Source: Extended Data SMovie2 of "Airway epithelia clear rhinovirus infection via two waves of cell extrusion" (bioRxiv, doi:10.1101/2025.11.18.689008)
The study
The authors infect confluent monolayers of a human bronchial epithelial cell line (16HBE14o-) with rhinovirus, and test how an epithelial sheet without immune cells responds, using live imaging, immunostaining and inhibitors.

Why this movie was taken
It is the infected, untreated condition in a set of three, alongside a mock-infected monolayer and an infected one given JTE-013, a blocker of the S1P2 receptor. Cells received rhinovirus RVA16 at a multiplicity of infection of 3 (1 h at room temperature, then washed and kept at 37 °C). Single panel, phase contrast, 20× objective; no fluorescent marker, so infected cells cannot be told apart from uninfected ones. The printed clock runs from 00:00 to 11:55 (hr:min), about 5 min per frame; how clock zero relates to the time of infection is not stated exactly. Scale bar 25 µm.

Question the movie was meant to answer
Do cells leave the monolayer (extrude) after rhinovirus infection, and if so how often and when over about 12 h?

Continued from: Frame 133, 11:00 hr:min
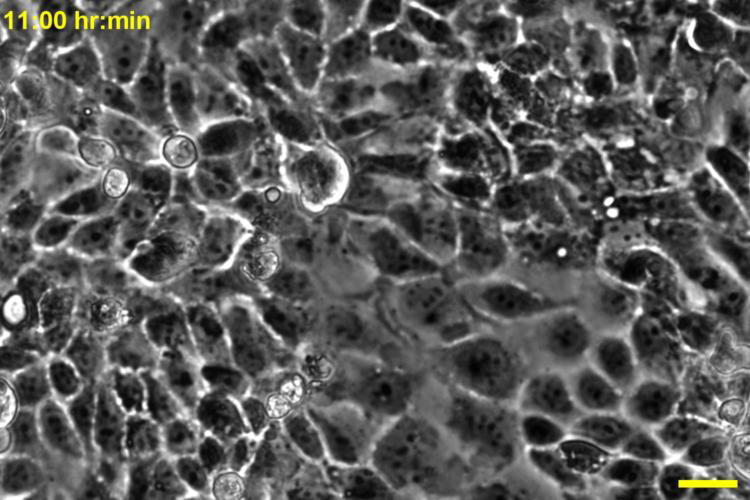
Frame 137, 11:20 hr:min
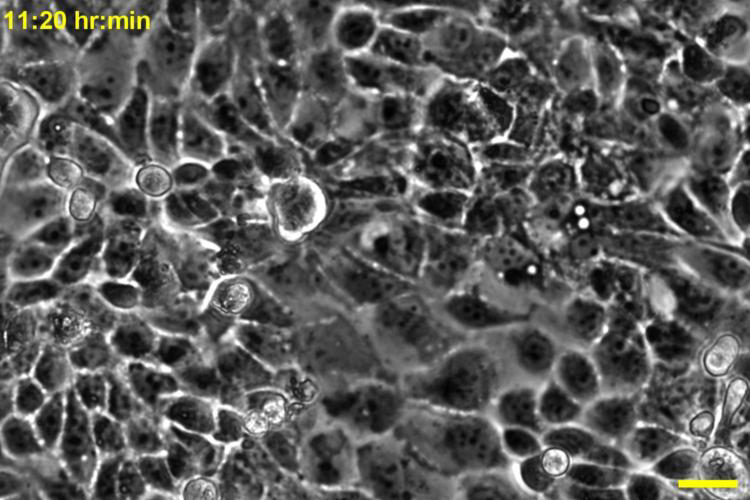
The sheet completes another extrusion and, nearby, replaces cells by division. Among the small upstream cells, the dark, granular cell lifts as a dome by 11:10, tilts off its crescent-edged neighbour by 11:15 and is a smooth, refractile sphere by 11:20. I called it dying in place; it instead leaves whole, without blebbing, and adjacent cells border the site without an obvious hole. This fits extrusion driven by actomyosin in the cell and its neighbours, though the base is hidden.

Beside the extruded sphere near the top, a dark oval cell pinches at 11:15 and is two small touching cells by 11:20, as in cytokinesis. The cell below gains a seam over the same interval, possibly a second division. Loss might relieve crowding and permit division, but the timing cannot show a link.

At the upstream edge, a body that is already detached changes shape between almost every pair of frames: dull and angular, bright and round by 11:05, angular again, then oval by 11:20. Its cortex probably contracts and relaxes repeatedly. The tented mound on the downstream side opens into two cells, one dark and flat, one granular, so its extrusion is not shown. The large bright-rimmed dome near the divisions stays attached, neither dividing nor fragmenting.

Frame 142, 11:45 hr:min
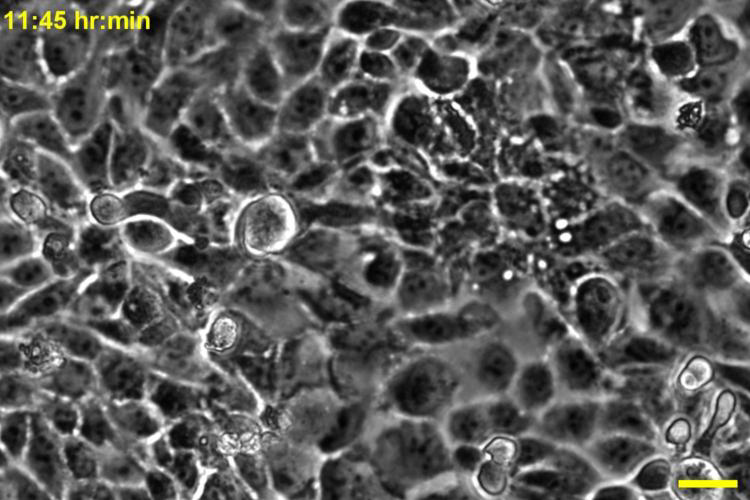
A second cell rounds beside the one just extruded. Among the small upstream cells, the crescent-edged neighbour that had lain under the new sphere rounds into a dull, smooth dome by 11:25, and by 11:45 the two sit side by side as a two-part body. This is adjacent rounding in sequence, about 5 minutes apart, and could reflect local signalling, shared infection or lost support; mitosis of the second cell is not excluded.

The detached sphere at the upstream edge keeps changing shape: two-lobed at 11:25, a bright sphere at 11:35, kidney-shaped at 11:40. Repeated recovery suggests live cortical contractility, not a single leak. On the downstream side, the lower member of the rounded pair grows a small bleb, then collapses into a dull, shrunken body between 11:40 and 11:45, probably dying after it left.

The large bright-rimmed dome becomes rounder and smoother, favouring extrusion. Near the top, a dark cell domes by 11:45; mitosis remains possible.

My suggested second division looks wrong: that seamed cell is now one bright-edged spindle. The two cells from the pinched oval stay separate, one elongating against the neighbouring sphere, so that division still stands.

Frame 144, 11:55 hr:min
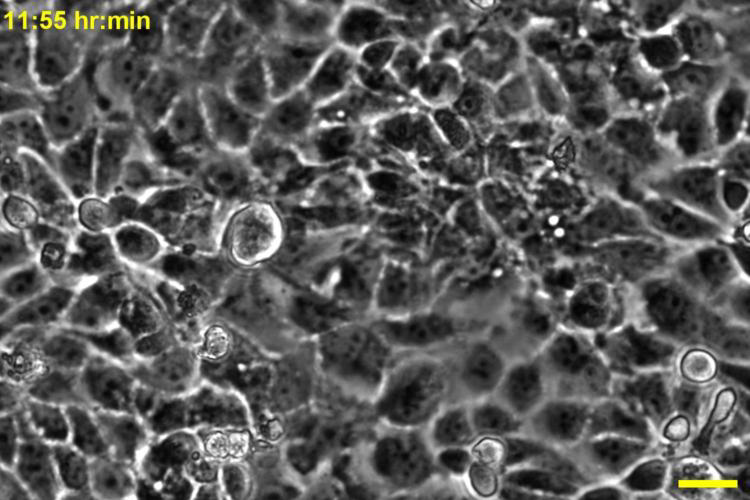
Shed and rounded cells do not simply decline, and some recover their shape. The detached sphere at the upstream edge stretches into a dull, two-lobed body at 11:50, then is one smooth, bright-rimmed sphere by 11:55. Its cortex probably drew a herniated lobe back in, as it has several times in the past hour. The two rounded cells among the small cells stay side by side, the brighter one somewhat lobed, and neither re-spreads.

In the sheet, the bright-rimmed oval cell in the right half contracts into a compact, dark, granular dome, possibly extruding or entering mitosis. The dark dome near the top becomes smaller and mottled, its fate open. The large bright-rimmed dome persists.

The movie ends with a largely continuous sheet still remodelling. Cells do leave it, mostly asynchronously, alongside death and division. Flow prevents a true count here, and linking this loss to RVA16 or S1P2 requires the mock and JTE-013 movies.

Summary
The bronchial cells form a joined sheet that must lose cells without opening its barrier. In other epithelia, S1P released by a departing cell activates S1P2 and Rho in its neighbours, whose actomyosin then squeezes it out [PMC4337653]. At 00:00 the sheet is largely flat and closed, with a few rounded cells already present. A flat cell blebs and breaks up by 01:15, and a rounded one fragments at 03:35–03:45. Much other rounding is mitosis: cells split at 03:00–03:05, at least four times between 06:10 and 06:50, and twice at 07:30–07:35. A very broad cell domes by 02:45, splits into lobes at 03:40, rejoins as one sphere and lies flat again by 04:45. Single extrusions become clear later. A wedged cell rises from 07:50 into a lasting sphere by 08:30. Another contracts from 09:10, loses its last tether and is a sphere by 09:30, with neighbours arranged radially around it. Others lift out whole by 09:55 and 11:20. At 11:55 the sheet is still largely continuous, suggesting that neighbours close most sites, although their bases are hidden.

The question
This movie answers the question partly. Cells do leave the monolayer: 07:50–08:30, 09:10–09:40, 09:40–09:55 and 11:00–11:20 show it best. Death in or on the sheet begins within the first 90 minutes, and losses recur asynchronously, without one synchronous wave. A reliable frequency cannot be given, because the sheet flows through the field, some cells enter already rounded, and mitosis or reversible rounding mimics early extrusion. More rounded bodies in a late frame therefore do not mean more extrusions. Clock zero is not tied exactly to infection, and infected cells are unmarked. The mock movie also contains isolated rounded and fragmented cells, including large domes, but fewer in the frames compared, so some loss is baseline turnover. Rounded cells persist with JTE-013 too. One uncounted field per condition cannot attribute the loss to RVA16 or S1P2.

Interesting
First, very broad cells round up and split abnormally: one into lobes that rejoin and re-spread (02:15–04:45), another into at least three bodies at 05:15 after nearly two hours of contraction. Multipolar or failed division of polyploid cells fits; apoptosis is less likely for the first. I am confident of the shape changes, moderately of the cause. DNA and tubulin labels would decide.

Second, touching cells sometimes round in succession, as in the trio by 07:35 and the pair at 11:20–11:25, yet the trio's fates diverge by 08:40. Local signalling, shared infection or strain could link them. Confidence is low, because isolated cells also leave (09:10) and several adjacent cells were in mitosis. Spatial statistics against mock, with infection, cell-cycle and S1P reporters, would test it.

Third, some rounded cells survive large bulges: one dome's lobe rejoins it after 10:20, and a detached body cycles between lobed and round from 11:00 to 11:55. This suggests that cortical actomyosin can retract herniations before death. I am fairly confident of the reversal, less so of the mechanism; F-actin, caspase and membrane-integrity reporters would test it.

